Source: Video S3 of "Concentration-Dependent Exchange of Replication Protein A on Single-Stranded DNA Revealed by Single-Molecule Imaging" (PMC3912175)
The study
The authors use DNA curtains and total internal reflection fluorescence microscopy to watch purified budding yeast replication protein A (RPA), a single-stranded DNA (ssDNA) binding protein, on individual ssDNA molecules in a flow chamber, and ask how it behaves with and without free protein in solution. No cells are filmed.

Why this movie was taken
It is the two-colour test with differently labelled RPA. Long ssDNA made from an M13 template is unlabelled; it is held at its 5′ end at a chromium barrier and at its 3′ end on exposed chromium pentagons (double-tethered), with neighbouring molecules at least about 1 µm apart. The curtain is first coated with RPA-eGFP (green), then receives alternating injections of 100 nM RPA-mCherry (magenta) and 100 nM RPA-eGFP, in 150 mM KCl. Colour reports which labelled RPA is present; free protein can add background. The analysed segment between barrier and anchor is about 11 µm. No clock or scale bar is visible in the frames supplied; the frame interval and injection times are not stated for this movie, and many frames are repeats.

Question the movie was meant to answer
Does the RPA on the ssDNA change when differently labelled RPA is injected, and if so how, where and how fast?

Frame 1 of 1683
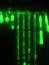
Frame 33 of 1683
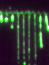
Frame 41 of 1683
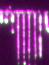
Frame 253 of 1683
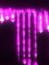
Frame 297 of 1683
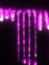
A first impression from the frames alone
Free-ended RPA-DNA bodies on both sides shorten together, to about a third of their starting length. Seen: the long body beside the strands extends at frame 41, re-extends less after the first pause (193), keeps shortening while straight (193 to 325), and is much shorter at 541 and 1681. The bodies on the far side also shorten; one starts with a detached-looking lower spot (1, 41) that never returns to that distance from the barrier. Double-tethered strands keep their span. Inference: parallel shortening of several molecules argues against one strand break and favours a shared cause: weaker flow, RPA-linked condensation, refolding, or sticking to the surface. The notes stress one body; the parallel behaviour narrows the causes.

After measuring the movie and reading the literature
Two free-ended DNA bodies lose their ends
Five protein-coated DNA bodies held at one end all shortened modestly as free protein was washed out, but only two shrank to well under half, and those two probably lost their outer part when the flow stopped.

Nobody logged the flow, there is no constant-flow control, and neither other movie shows free-ended bodies. The causes below are inferred from one field and five bodies.

What is seen: five dense RPA-ssDNA bodies, held only at the barrier, lie beside four double-tethered strands. They are steady for 30 frames, and all five lengthen when RPA-mCherry first arrives. The DNA had been coated at 0.2 nM RPA, and more RPA is known to lengthen M13 ssDNA under flow, so this step is ordinary. All recoil when flow appears to stop.

At restart the bodies differ. R1 and L3 reach only about 55% of their earlier length; L1 and R2 lose nothing clear and L2 is ambiguous. R1 and L3 are the two bodies that had a dark gap and a separate outer segment. Just before the stop their inner segments end at 25.5 and 14.5 px; after it the whole bodies end at 25.5 and 13.8 px. Relative to the other three, R1 intensity falls from 0.72 to 0.58 and then 0.47 across the first two pauses, and L3 from 0.34 to 0.31 and then 0.24. That favours loss of the outer DNA, by breakage or by release of another molecule. The intensity fall at the first pause is smaller than the outer segment's share, R1 later partly recovers, and pixels clip, so I put this at about 60%. The first reader argued that parallel shortening speaks against breakage; for these two bodies the evidence leans the other way.

What is shared is smaller. In the first wash-out all five shorten while straight, by 2.5-5.4 px, and by 1.1-3.8 px in the green channel. Refolding or a change of binding mode as excess RPA leaves is the likeliest cause, but only about 45%: new RPA hardly restores the length and later wash-outs are weak or mixed. Protein arrival and wash-out times give no sign of fading flow. Later pauses cost nothing consistent. Only one body ends at a third; three end near 0.7. Double-tethered strands do not shorten, as anchoring requires.

Human RPA condenses slack ssDNA irreversibly in tweezers. That may contribute here, but 2 of 5 bodies with an intensity loss is not good evidence for it. All six source figures were opened; Fig 5B reports colour exchange only. The finding is largely ordinary, with a small wash-out effect left to test under constant flow.

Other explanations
1. Slack ssDNA condensing with free RPA, irreversible at weak flow force. For the steps about 20%, for the shared part about 15%. For: known for human RPA. Against: only 2 of 5 lose length clearly although all five recoil in the same RPA; intensity falls in those two; pauses 3-6 add nothing consistent; the shared loss happens while straight. It could explain the part of the loss that intensity does not.
2. Weaker flow, about 5%. Against: wash-out half-times 39, 27, 27, 27, 27, 33 frames and arrival times 21, 18, 19, 17, 18, 12 frames do not lengthen; bodies respond unequally. These are proxies.
3. Sticking to surface or barrier, or bundle rearrangement, about 15% for the steps. Mobile spots above the barrier in pauses. Not excluded.
4. Red saturation or colour change moving the apparent edge: contributes. It inflates red tips after restart and explains much of the apparent pause-2 loss in L1, L2, R2 (green shows none). It does not remove the 5 of 5 green shortening under flow. As the sole cause about 5%.

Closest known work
Nearest for slack shortening, PMC13255724 (opened): human RPA, 40 nM, irreversibly shortens relaxed ssDNA in 30-60 s and needs free RPA. Same: pause plus free RPA precedes lasting shortening. Differs: here 2 of 5, with intensity loss, yeast protein, weak flow.
Nearest for length against free RPA, PMC10313831 (opened): yeast-type ssDNA curtains under flow; more RPA lengthens M13 ssDNA strongly, and binding mode affects length. Same: first extension. Differs: no stop-start cycles in the passages read.
PMC4365408 (opened): RPA lengthens ssDNA under force, amorphous without force.
PMC10113159 and PMC7430644: abstract openings only.
Left as new: only a modest, poorly reversed shortening of five bodies in one wash-out.

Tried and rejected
My first reading, slack condensation as the main cause for all bodies, was demoted: clear pause losses are 2 of 5, and the gap and intensity tests favour loss of the outer segment. My first intensity test divided R1 by the double-tethered strands and found no matching fall (0.56, 0.41, 0.53, 0.50, 0.64); strands exchange and bleach differently, so other bodies are the better reference. The green R1 tip at frame 46 that I had called a failure marks the end of the inner segment. Length as a reversible gauge of free RPA: rejected. Global flow decline: rejected on proxies. Exponential fits: 66-330 frames, poorly constrained, not used. First script failed on a blank frame; frame 1132 excluded.

